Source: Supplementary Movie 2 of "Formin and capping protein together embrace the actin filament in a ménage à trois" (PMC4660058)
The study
The authors use purified proteins, with no cells, in a microfluidic flow chamber on a fluorescence microscope to follow single actin filaments. They ask how a formin (mDia1 FH1-FH2-DAD), which speeds growth at the barbed end, and capping protein (CP), which blocks growth there, affect each other.

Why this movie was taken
It is a check on the set-up in which biotinylated SNAP-mDia1 is fixed to a passivated coverslip through neutravidin. Actin is added at the barbed end, held at the formin, and the pointed end is free in the flow. Formins are exposed to a nucleation mix (2 µM actin, 20% Alexa488-labelled, with profilin) and an observation mix (1 µM unlabelled actin with profilin), 15 s each in alternation; 400 nM CP is used in the experiment. Only Alexa488-actin is fluorescent; formin and CP are unlabelled. Single small grey-scale field. The methods give one frame every 30 s, but no clock or scale bar is evident in the frames seen, and the timing of the CP exposure in this file is not known.

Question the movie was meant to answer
What happens over time to actin at an anchored formin site that has been exposed to CP?

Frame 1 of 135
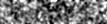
The system is a single formin dimer, mDia1, fixed to the coverslip through biotin and neutravidin, with actin supplied in solution. Its FH2 domains encircle a filament's barbed end and stay on as subunits add, while its FH1 domains bring in profilin-actin to speed that addition. Because the formin cannot move, each new subunit should push older actin downstream, with the pointed end leading in the flow. The alternating mixes should write a record into the filament: labelled actin added in one, dark actin in the other, so a labelled segment moving away from the anchor would report growth at the formin.

Capping protein competes for the same barbed end and stops growth. The test is whether an anchored site exposed to it pauses, resumes or loses its filament, and whether a formin left behind can nucleate another. Since formin and capping protein are both unlabelled, their state must be inferred from actin.

At present no filament can be identified: the field holds only irregular speckle, with no line continuing from a fixed point, and its strong contrast is probably amplified background. The formin may be empty, or may hold a filament too short, too faint or too dark to detect. This frame cannot show whether capping protein has arrived.

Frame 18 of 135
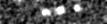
The anchored mDia1 nucleated a filament, elongated it, and then stopped without losing it. One labelled patch appears in frame 2, two segments in frame 3 and three in frame 4; each new one enters at the same upstream place while the older ones move downstream with dark actin between them. That is processive growth at the formin-held barbed end, one mix cycle per frame.

From frame 5 no labelled segment is added, yet all three keep moving downstream through frame 8 with their spacing kept. The formin is therefore adding dark actin, and the absence of label over several cycles means the alternation had been replaced by an unlabelled supply. Growth per frame is about half the earlier value, as a more dilute actin supply would give.

The advance slows between frames 8 and 9, and the segments then hold their positions through frame 18, about 4.5 minutes. Capping protein is the likely cause, joining the formin-held end and blocking addition. Had it displaced the formin, the flow should have carried the filament off, so continued tethering suggests that both share the end. Labelled mDia1 and capping protein have been seen together on such arrested ends in other work (PMC4660045). The downstream segment still swings sideways, which argues against sticking to the glass. A loss of actin supply would look similar, and capping protein itself is unseen.

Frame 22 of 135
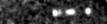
The formin site has started pushing actin out again, so the stop was reversible. Through frame 19 the three labelled segments stay where they were. The filament begins to advance by frame 20, moves most between frames 20 and 21, and moves less by frame 22. All three segments shift downstream together with their spacing kept, so the added length lies upstream, at the anchored barbed end. No new labelled segment appears there, so the actin being added is unlabelled, as it was before the stop.

The likeliest explanation is that capping protein left the shared end while mDia1 stayed on, freeing the formin to add profilin-actin. The speed supports this: between frames 20 and 21 the filament gains almost as much as it gained per frame just before the stop, as expected if the same formin resumes in the same supply. In other work about a third of complexes holding both proteins ended by capping protein leaving, most often with renewed growth (PMC4660045). Smaller steps on either side fit growth that begins and slackens within a frame.

A slip at a weak attachment would have no reason to match the earlier growth rate, but it is not excluded, and only the supply history could separate uncapping from returning actin.

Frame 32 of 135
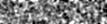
The site has now lost its filament, and the loss was abrupt. All three labelled segments are present in frame 31 and none remains in frame 32, where only amplified background is left. Depolymerization should have shortened the filament from an end and bleaching should have dimmed it gradually, so the whole filament most likely let go and was swept off by the flow.

Before that it had stopped a second time: from frame 22 to frame 30, about 4 minutes, the segments held their positions and spacing. Growth, arrest, a short burst at nearly the earlier rate, and a second arrest are what one would expect if capping protein left the shared end and another joined it. Complexes of mDia1 and capping protein last about 3 minutes on average in other work (PMC4660045), close to these two pauses. An interrupted actin supply could also start and stop growth.

Between frames 30 and 31 the segments move slightly downstream once more, so growth may just have resumed or the attachment may have been yielding. It is therefore unclear whether the filament left capped. mDia1 dissociating from the barbed end is the simplest cause; a broken anchor or a cut near it would look the same. A new filament growing from this spot would show that an active formin stayed behind.

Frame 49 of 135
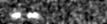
The site has acquired a new filament, probably nucleated by the same mDia1 dimer after it lost the first one. No filament can be identified there from frame 32 through frame 47. In frame 48 one double labelled patch appears, close to where the first filament began, and in frame 49 this double patch lies downstream of a new labelled segment, with dark actin between them. One patch becoming two in one 30 s cycle, with the addition on the upstream side, is what a formin adding labelled and then unlabelled actin at a working barbed end should produce.

The anchor and formin therefore probably survived, so the first filament likely left by dissociating from mDia1, which weakens the broken-anchor explanation. A stub left by a cut could also regrow once uncapped, and a filament arriving from elsewhere is still possible.

How long the formin truly waited is uncertain. Without the labelled nucleation mix a new start could be neither made nor seen, and that mix had been off while the first filament was arrested. In frame 43 a row of evenly spaced labelled segments lies along the field edge, probably a neighbouring filament, so alternation may have returned by then. Steady downstream advance with new segments added upstream would settle whether this one grows here.

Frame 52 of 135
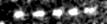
The anchored mDia1 is now elongating this filament processively, one labelled segment per frame, which matches one 30 s cycle of the two mixes. The segments go from two to five between frames 49 and 52. Each new one appears near the same fixed place while the older ones move downstream with their spacing kept, and the double segment stays in the lead as the oldest, near the free pointed end.

This growth record makes a filament arriving from elsewhere unlikely and shows that a working formin remained here, so the broken-anchor explanation for the first loss is now weak. Capping protein does not appear to hold this barbed end, though whether it is still in solution cannot be seen. Regrowth from a remaining stub is still possible.

The two newest intervals between segments look slightly longer than the older ones. Other work shows that pulling speeds mDia1 when profilin is present, so rising drag on the lengthening filament might contribute, but the difference is small.

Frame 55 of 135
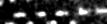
The anchored mDia1 keeps adding actin without a visible pause, even though five labelled segments are in view throughout. In each cycle one new segment forms near the anchor while the oldest passes out of the field, so the nearly unchanged picture is turnover of the pattern, not arrest. A newly made segment with a small downstream companion moves from first to second to third place in frames 53 to 55. The shorter, older intervals also move along in order, and the free end now lies out of view.

Growth per cycle has risen by roughly a quarter to a third since the earliest intervals, then levelled off. Increasing drag pulling on mDia1 could contribute, as could actin supply settling after a solution change. A row of segments with similar spacing touches the field edge in frame 55, probably a neighbouring filament, which favours conditions shared across the chamber. Nothing here suggests that capping protein occupies this barbed end, so the site's formin remains fully functional after losing its first filament.

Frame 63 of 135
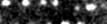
The second filament has now left the site, this time with no preceding arrest. Through frame 62 mDia1 kept adding about one similar-length interval per cycle: a fainter segment moves from first to second to third place in frames 58 to 60. By frame 63 the whole row is missing, including the newest segment, so the filament let go at or very near the anchor. A cut further downstream would have left that segment behind. Formin dissociation during elongation is the simplest explanation, but breakage or capping within the last cycle is possible. The bright remnant downstream cannot be assigned.

The neighbouring filaments show that flow and actin supply persisted. One row advances by a full interval in the last cycle. Another holds its positions in frames 58 to 62, while this site grows, then advances with a new segment upstream. That pause and restart is probably local to its barbed end, as capping and uncapping would predict, though its edge position makes this tentative.

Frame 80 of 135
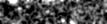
The mDia1 site shows no recognizable regrowth after losing its second filament, while the filaments around it leave at different times. The neighbour that had just restarted is gone by frame 64, one cycle after its advance. The row on the opposite edge is in view again in frames 65 to 68 and absent from frame 69, though it had been swinging across the edge. Staggered disappearances fit separate anchors letting go better than one flow disturbance.

The downstream remnant I could not assign now looks like a separate tethered filament. It holds its place through frame 69, then advances and gains a new upstream segment by frame 71, as growth restarting at a barbed end would give. It then nearly stops again and is gone in frame 75, too abruptly for gradual depolymerization. Uncapping and recapping could explain this, but so could a slip.

Another neighbour appears along the field edge: one bright labelled patch in frame 77, two in frame 78, and the leading one farther downstream in frame 79, by about one cycle's growth each time. Labelled actin and flow were therefore still available, so an exhausted supply does not explain the empty site. Two faint spots keep their places from frame 69 onward and are probably actin adsorbed to the glass. The formin may be waiting to nucleate, inactivated or lost; only a new segmented filament would show it survived.

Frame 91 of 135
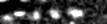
The mDia1 site has started a third filament after the longest empty interval so far, frames 63 to 87, about 12.5 minutes. In frame 88 one labelled patch appears where the second filament had begun. In frames 89 and 90 the leading segment moves downstream by a similar distance each cycle, while a labelled segment remains at the starting place, and by frame 91 a row extends downstream. Growth per cycle is close to that of the second filament when it was young. Renewed nucleation by the original mDia1 is the simplest reading; a regrowing stub remains possible.

Some segments look swollen and change brightness because a second row of labelled actin, entering from upstream beyond the field, lies beside this one from about frame 89. Overlap with that filament, rather than irregular growth, probably explains the confusing pattern, but it prevents tracing every segment.

Farther downstream, a compact actin spot appears in frame 84 and keeps its place through frame 90, after which the long row runs over it. A few dim segments lie beyond it in frames 87 to 89 and are gone in frame 90. They could be a short-lived filament from another formin there, or actin caught by the flow.

The return of growth suggests little capping at this end now, but capping protein itself is unseen.

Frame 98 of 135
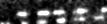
This filament is now securely identified as a product of processive growth by an anchored mDia1, the confirmation I was waiting for. Between frames 95 and 98 one labelled segment enters near the same upstream place per cycle, while all the older ones move downstream together. The unequal intervals serve as a barcode: a notably short one lies closest to the anchor in frame 97 and second in frame 98, its length kept. Subunits therefore enter only at the formin-held barbed end, and an arriving or sliding filament is unlikely. From frame 91 to 93 the spacing was too regular to separate growth from arrest.

A neighbouring filament, swinging in from the field edge, advances by a similar amount from frame 97 to 98, so actin supply and flow are shared. Its earlier overlap probably explains the confusing pattern around frame 91. A small spot beneath the row stays put, as adsorbed actin would.

No arrest is visible from frame 95 on, so capping protein is probably absent from this end. Whether this is the original formin remains likely but unproven.

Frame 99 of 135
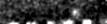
The anchored mDia1 has lost this filament too, within one frame interval and straight out of processive growth. The whole row seen in frame 98, including the newest segment next to the anchor, is missing in frame 99. Depolymerization or bleaching would hardly erase it so fast, and a cut downstream would have left that newest segment behind. The filament therefore let go at or very near the formin, as in frame 63. mDia1 dissociating from an elongating barbed end is the simplest cause. Capping protein binding and displacing it within this one cycle cannot be excluded, nor can breakage near the anchor.

The neighbouring filament stays tethered along the field edge and still carries a regular row of segments, which argues against a chamber-wide flow failure. Its pattern has shifted downstream, probably by growth, though sideways swinging prevents a clean measure. The compact spot left behind sits where a faint shoulder lay beside a segment in frame 98, so it is probably adsorbed actin rather than a new nucleus.

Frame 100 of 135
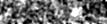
The anchored mDia1 shows no new filament one cycle after its loss: no labelled segment appears at its upstream place, and none lies in line downstream. A dimer left bare would still have to nucleate before it could elongate, and one cycle may be too short for a visible start, so this does not show that the formin is inactive.

The neighbouring filament's row along the field edge is no longer recognizable. It may have detached, but it had been swinging in and out across that edge, so it could simply have moved just outside the field. I therefore cannot count this as a second dissociation or as an effect of capping protein.

The compact actin spot keeps its place in the flow. Its apparent growth comes with stronger contrast across the whole field once the bright row is gone, so it probably gained no actin. That still fits adsorbed actin; a segment emerging downstream of it would instead suggest nucleation there.

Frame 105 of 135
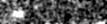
The anchored mDia1 may be starting another filament, but only the first hint is visible. No labelled row can be identified from frame 101 to frame 104. In frame 105 a compact, bright patch of labelled actin appears abruptly at the place where the second and third filaments began. One labelled-mix exposure could produce such a patch if a bare formin nucleated a filament and elongated it, so the empty interval of about 3 minutes may be the wait for nucleation. A fragment caught from the flow would look the same in a single frame, although landing on just this spot would be a coincidence. Movement downstream with a new segment behind it would favour growth.

The compact spot downstream is gone by frame 101. It had been held in one place since frame 84, about 8 minutes, so it was probably adsorbed actin that eventually let go or bleached; it produced no filament after the row left.

A patch of labelled actin along the field edge moves downstream between frames 103 and 105 by about as much per cycle as a formin-held filament grows. It is probably part of a neighbouring filament that is still elongating, which would mean actin supply continues. Capping cannot be judged at this site without a growing barbed end to follow.

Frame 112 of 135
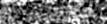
The anchored mDia1 nucleated a new filament, elongated it processively, and then lost it. The labelled patch in frame 105 was its start: one segment becomes two in frame 106, three in frame 107 and four in frame 108, with each new segment at the same upstream place and the older ones moving downstream. The intervals are nearly equal, the newest being slightly the longest. This makes a fragment caught from the flow unlikely. Because growth can be followed from an apparently empty site, it is the clearest evidence here for nucleation by a surface-bound formin, though an undetected stub cannot be ruled out.

In frame 109 the whole row is gone, including the segment nearest the anchor, so the filament let go at or close to the formin within one cycle. No arrest is visible through frame 108, so dissociation during growth is the simplest cause; brief capping or breakage within that last cycle remains possible. The filament was still short, so a large drag built up over great length was not needed. No filament regrows through frame 112, whose strong speckle is amplified background. The formin may be waiting to nucleate again, or may be inactive.

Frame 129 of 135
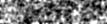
The mDia1 site remains without a recognizable filament, now about 20 frames or 10 minutes after the last one was lost. No labelled segment persists at the anchor, and none lines up downstream as alternating growth would require; the strong speckle is amplified background.

A bare formin's wait for nucleation is random, and this site has already been empty for 16 frames and once for 25 before a filament returned, so this wait does not show inactivation. In a similar assay elsewhere, about three quarters of anchored mDia1 sites had made a new filament within 500 s (PMC5969902). Still, mDia1 may have come off the glass or lost activity. A filament lasting less than a cycle could also have been missed.

A neighbouring filament comes briefly into view. One bright patch lies at the upstream field edge in frame 123, and in frame 124 three separate labelled segments form a row there; by frame 125 all are gone. The alternating pattern marks a formin-built filament. It reaches too far in one cycle for growth alone, so it probably swung into view, or was passing after detachment. Its pattern shows that formins nearby had been working in these mixes, but its growth cannot be timed. With no barbed end to follow at this site, nothing here bears on capping protein.

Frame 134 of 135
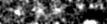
The anchored mDia1 has probably nucleated and begun elongating yet another filament, so the long empty stretch looks like a wait rather than loss of the formin. No row is recognizable through frame 131. One patch of labelled actin then appears in frame 132 at the place where the earlier filaments began, a second segment lies downstream of it in frame 133, and a third in frame 134, while one segment always remains near the same upstream place. One segment per cycle is what a formin-held, uncapped barbed end should add, repeating the sequence that began in frame 105. The segments are diffuse and their intervals differ somewhat, probably because the short filament is swinging in the flow, so a stub regrowing or a nearby formin remains possible.

Bright labelled actin at the downstream field edge in frames 133 and 134 probably belongs to something else. So does a compact spot farther downstream, off the row, which is seen in most frames from frame 130 and so was there before this filament started.

Across the movie, repeated loss and regrowth from one spot suggest that formin activity survives at this site. The two early arrests, separated by a short burst of growth, remain the best candidates for capping here; capping protein itself was never seen.

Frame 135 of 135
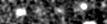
The anchored mDia1 is probably still elongating the latest filament, but this last cycle does not prove it. A bright labelled segment lies at the anchor, and two weaker ones follow downstream at nearly even intervals, where segments would also be expected if a new one had entered and the older ones had moved on. Because the intervals are so alike, a row advanced by one full cycle would look almost the same as one that paused. The difference should show in a fourth, leading segment. Faint extra labelled actin does lie in line at that place, which favours growth, but it merges with the compact bright spot beside it.

That bright spot is not the leading end of this filament. It lies off the row and was already near this place before the filament began, so it is probably adsorbed actin or belongs to another filament. The bright actin at the field edge also keeps its place, so it is probably adsorbed or separately tethered.

The movie thus ends with labelled actin again at the site. The repeated, better-resolved regrowth earlier supports formin activity surviving the losses. A pause here could be capping, but one interval cannot show it, and the two early arrests remain the best candidates.

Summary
MDia1 is fixed to the glass and holds a filament's barbed end while adding profilin-actin. Older actin is pushed downstream, and the alternating mixes record growth as labelled segments separated by dark actin. Times assume 30 s per frame.

The first filament was nucleated by frame 2 and gained one labelled segment per cycle to frame 4. It then grew with dark actin alone, stopped by frame 9 (4 min) and stayed tethered. It advanced again in frames 19 to 22 at nearly its earlier rate, stopped a second time until about frame 30, and was gone in frame 32 (15.5 min). A second filament started in frame 48 (23.5 min), grew by one interval per cycle and was lost in frame 63 (31 min). A third started in frame 88 (43.5 min), partly hidden by a neighbour, and was lost in frame 99 (49 min). A fourth started in frame 105 (52 min), grew to four segments in frame 108 and was gone in frame 109 (54 min). A fifth probably started in frame 132 (65.5 min) and lasted to the end.

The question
The movie answers partly. The filament arrested twice, for about 5 and 4 minutes, while still tethered; a burst of growth separated the arrests; then it left abruptly. This fits capping protein joining the mDia1-held end, leaving, rejoining, and the filament finally detaching, which is also how the authors' legend reads the site. The arrests came after labelled segments stopped being added, as expected if the alternation was replaced by unlabelled profilin-actin with capping protein. Elsewhere, both proteins have been seen together on arrested ends for about 3 minutes on average (PMC4660045).

Later filaments began within about one patch width of the first. A working formin therefore probably survived each loss and nucleated anew, which favours filaments dissociating from mDia1 over the anchor breaking.

Capping protein is unlabelled and its exposure is not marked in the movie, so an interrupted actin supply is not excluded. Nor can the movie prove that one formin made every filament or exclude an undetected stub regrowing.

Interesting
First, three filaments let go at or near the anchor with no arrest seen beforehand (frames 63, 99 and 109), after about 7.5, 5.5 and 2 minutes of growth. mDia1 may dissociate randomly while elongating; tension speeds this in other work (PMC5969902), but one of these filaments was short. I am moderately confident of the detachment, less of its cause. Lifetimes measured on many anchors at several flow rates, with and without capping protein, would test it.

Second, the empty intervals varied: about 16, 25, 6 and 23 frames, or 8, 12.5, 3 and 11.5 minutes. During the first, the labelled mix may have been absent for part of the time. Random nucleation could explain the rest, since in a similar assay about three quarters of anchored formins had renucleated within 500 s (PMC5969902); switching between active and inactive formin is possible. Confidence is low with so few intervals. Labelled mDia1 and varied actin concentration would help.

Third, growth per cycle rose by roughly a third as the second filament lengthened, and the third and fourth show a similar, less clear trend. Repetition in separate filaments favours drag on mDia1 over a single settling of the supply. Confidence is low to moderate. Changing flow at fixed actin concentration, with neighbouring filaments as controls, would separate these.

